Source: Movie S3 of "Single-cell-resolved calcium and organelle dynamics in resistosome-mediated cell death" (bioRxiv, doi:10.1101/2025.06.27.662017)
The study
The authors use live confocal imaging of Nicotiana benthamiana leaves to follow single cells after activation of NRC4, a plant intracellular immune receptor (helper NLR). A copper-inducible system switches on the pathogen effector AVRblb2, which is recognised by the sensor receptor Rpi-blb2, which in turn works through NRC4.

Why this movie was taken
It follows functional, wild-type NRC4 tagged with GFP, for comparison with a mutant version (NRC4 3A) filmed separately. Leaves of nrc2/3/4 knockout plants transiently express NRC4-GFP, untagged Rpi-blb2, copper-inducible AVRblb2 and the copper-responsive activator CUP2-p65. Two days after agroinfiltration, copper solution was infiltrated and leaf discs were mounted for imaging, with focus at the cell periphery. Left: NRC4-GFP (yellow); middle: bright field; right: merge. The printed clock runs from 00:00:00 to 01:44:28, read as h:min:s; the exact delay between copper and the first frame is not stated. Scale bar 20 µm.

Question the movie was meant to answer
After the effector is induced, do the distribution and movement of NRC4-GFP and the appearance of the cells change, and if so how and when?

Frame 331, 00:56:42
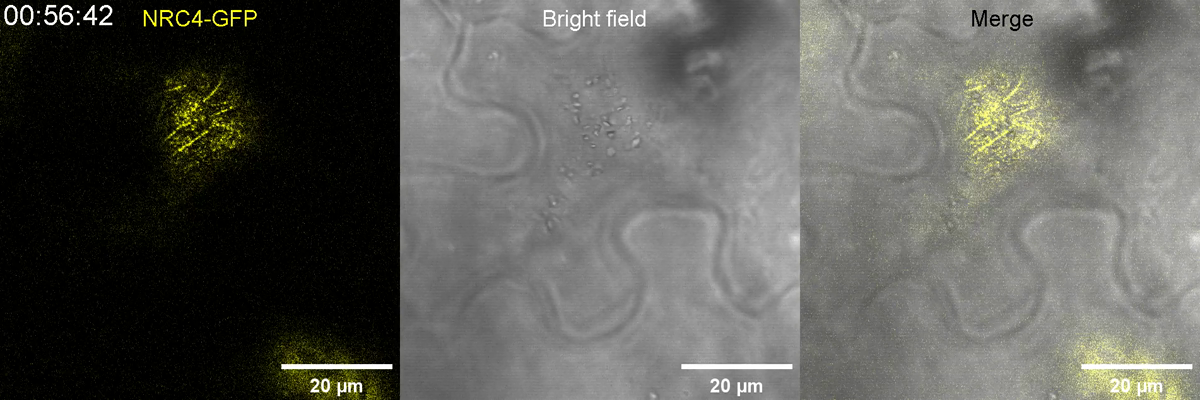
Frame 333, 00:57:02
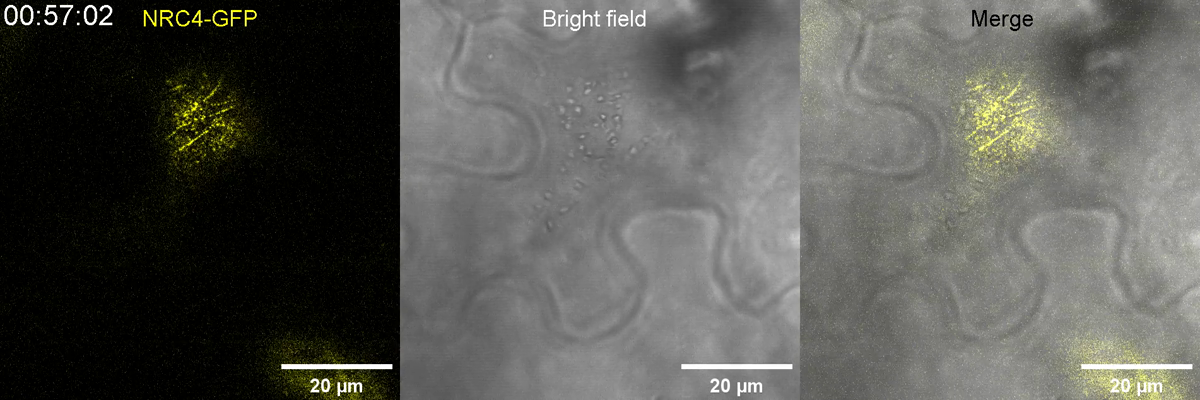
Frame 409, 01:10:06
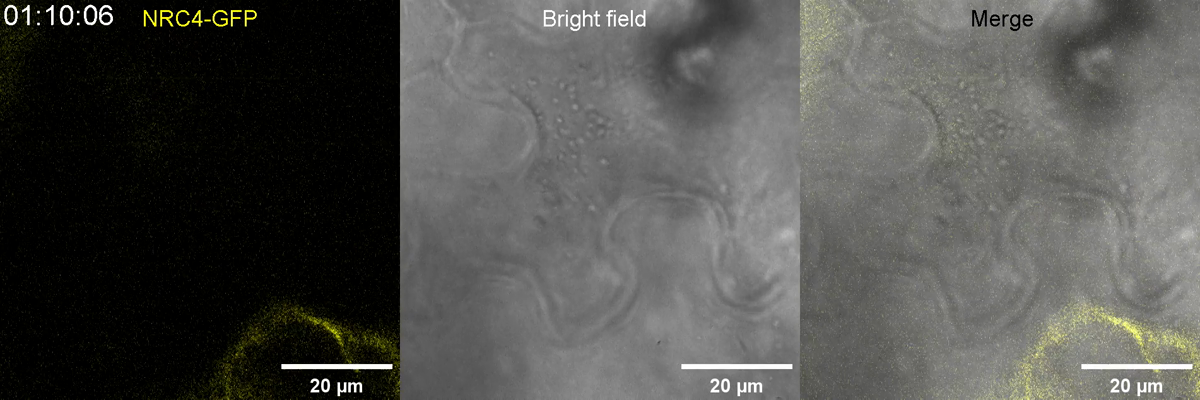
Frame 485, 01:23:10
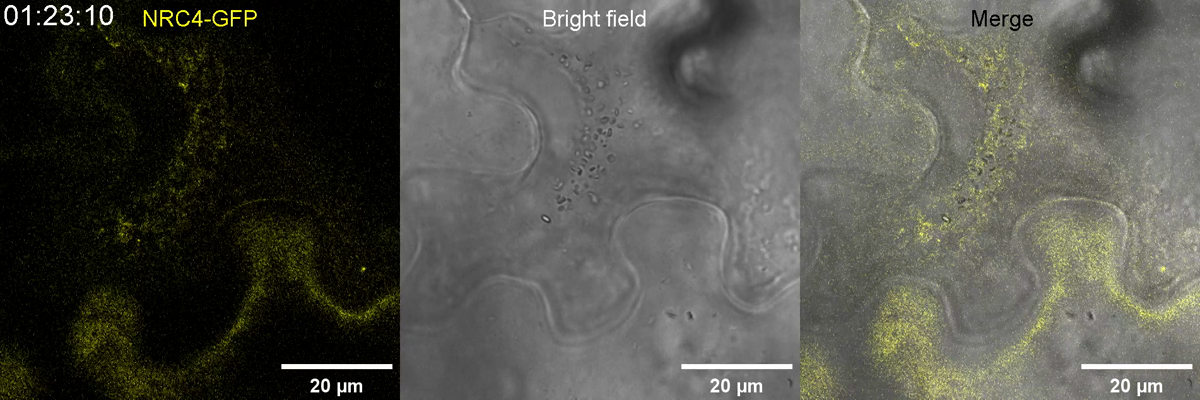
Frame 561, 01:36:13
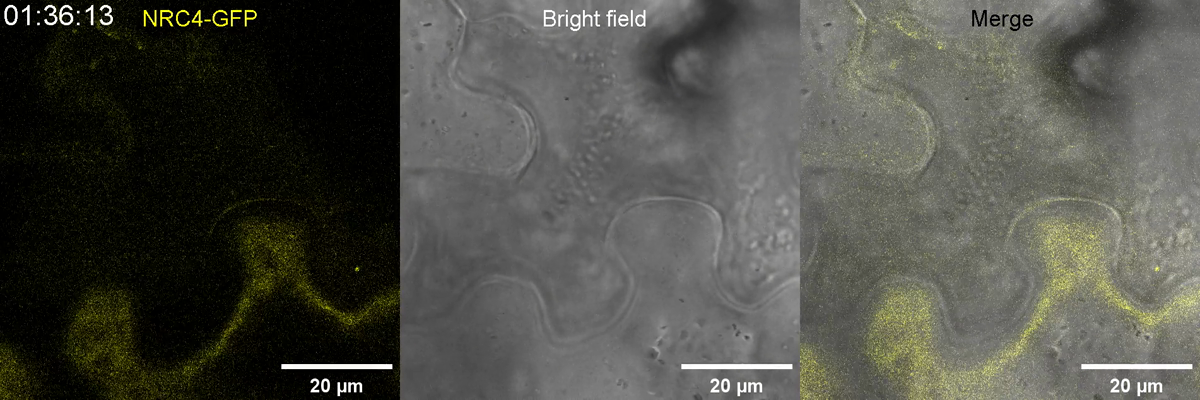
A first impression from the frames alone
Organelles freeze and are then carried as one raft, suggesting that the cytoplasm gels before shrinkage. Seen: granules that rearranged every 20 s stop between about 64.5 and 67 min. From about 75 min the group moves away from the wall while nearly keeping its internal arrangement. Inference: even thermal jostling appears suppressed, which fits a solid-like cytoplasm or crosslinked cytoskeleton rather than motor arrest alone. ATP loss, acidification after vacuole leakage, or dehydration could cause this.

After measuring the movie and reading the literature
Jostling granules freeze before dying cell shrinks
In the one dying leaf cell where this could be followed, small granules kept moving for about 23 minutes after the immune receptor clustered, stopped within about 2-3 minutes, and were later pushed together, not carried as a rigid raft, as the cell pulled off its wall; a 2012 study of another plant already reported a similar stop at vacuole rupture.

Untested first: the cause. This movie has no vacuole, pH, energy or stiffness readout, one focal plane and one cell that can be followed.

In that cell (1 of 1), NRC4-GFP puncta and filaments appear at about 42 min and stay put. Granules about a micrometre across become visible in the same minutes and keep rearranging: their pattern is lost within 20.6 s, and a tracker follows 0 of 31 and 2 of 32 of them. Between about 64.5 and 67 min the pattern locks; then 33 of 40 and 28 of 34 can be followed, with step residuals at the measurement floor, near 0.1 um. A slow creep remains, and jostling below that floor cannot be ruled out. The freeze in the images is real.

The raft is not rigid. During retraction neighbouring distances change by 0.48-1.89 times and the near-wall side generally moves farther, though not monotonically. The NRC4-GFP edge advances as granules clear behind it, so they are probably inside the cell. Fig. 2E already shows this retraction.

The authors report organelles stopping minutes before puncta, and Movie S9 mitochondria do so at about -3 min. These granules are therefore a different population or compartment. Transvacuolar strands break into vesicle-like bodies at puncta time (Fig. 6G), and tonoplast breakdown centres near +24 min in 23 other cells (Fig. 7B), close to the +23 min freeze. Lace-plant cells give a direct precedent: organelle aggregates show Brownian motion in the vacuole, tonoplast rupture ends it, and the plasma membrane collapses after (PMC3466136). I favour this reading at about 55%, by inference.

Evidence against it: particles in Movie S5 keep moving after the calcium reporter floods the cell, though their compartment is unclear; granules show no relation to NRC4-GFP position; Fig. 6F shows tonoplast marker loss far earlier. The neighbouring wall's appearance also changes exactly through the freeze, so a focus change revealing an already static set keeps about 20%. Gelation, known from dormant yeast (PMC4850707), keeps about 15%.

No repeat was found in five other movies, most of which could not test it. What remains new is modest: a late, second stop timed against NRC4 clustering in one cell. Bright-field z-stacks with tonoplast and mitochondrial markers at one frame per second, plus inert tracers, would decide between vacuole rupture, focus and gelation.

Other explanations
1. Cytoplasm gelation (first reader), about 15%. For: arrest exceeds motor loss. Against: not a stiff solid (near-pair ratio 0.48-1.89), slow creep persists; a soft gel is not excluded. Needs tracers and pH/ATP; cannot be run here.
2. Focus change brings an already static set into view, about 20%. For: wall pattern changes exactly then, more granules appear. Against: the same granules persist through later refocusing jumps and no mobile ones are evident. Needs a z-stack.
3. Motor/actin arrest alone, under 5%: reported 2-4 min before puncta, measured for S9 mitochondria.
4. Bacteria, about 5%: some are rod-like and Agrobacterium is present; against, they appear with NRC4 clustering and clear with the retracting edge.
5. Duplicate/spliced frames: rejected.

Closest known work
PMC3466136 (opened): nearest. Live imaging of lace-plant developmental death: organelle aggregates show Brownian motion in the vacuole, tonoplast rupture ends it, plasma membrane collapse follows, about 20 min from rupture to collapse. Same order. Differs: developmental death, other species, aggregates located in the vacuole by z-stack; there a tonoplast event was seen, here it was not.
Source preprint 10.1101/2025.06.27.662017 (opened): early organelle arrest, tonoplast breakdown, retraction; no late granule arrest found.
PMC4850707 (opened): acidification arrests organelles and tracers in dormant yeast with a solid-like cytoplasm; supports plausibility of gelation only; reversible survival state.
PMC11467418 (not opened; abstract only): NLR death at the vacuole.
Left as new: the late stop in an NRC4-triggered cell, timed against NRC4 clustering, n=1.

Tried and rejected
Rigid raft: rejected. Duplicate frames: rejected. Granule/GFP exclusion: null, uninformative. S23 region correlation: dominated by walls. S5: compartment unclear, leaning against. Granules as ordinary cytosolic mitochondria: disfavoured by S9 timing. Not possible or not done: full frame rate (every second frame decoded), tracking in the mobile phase, z-position, further marker movies (limit of five reached).

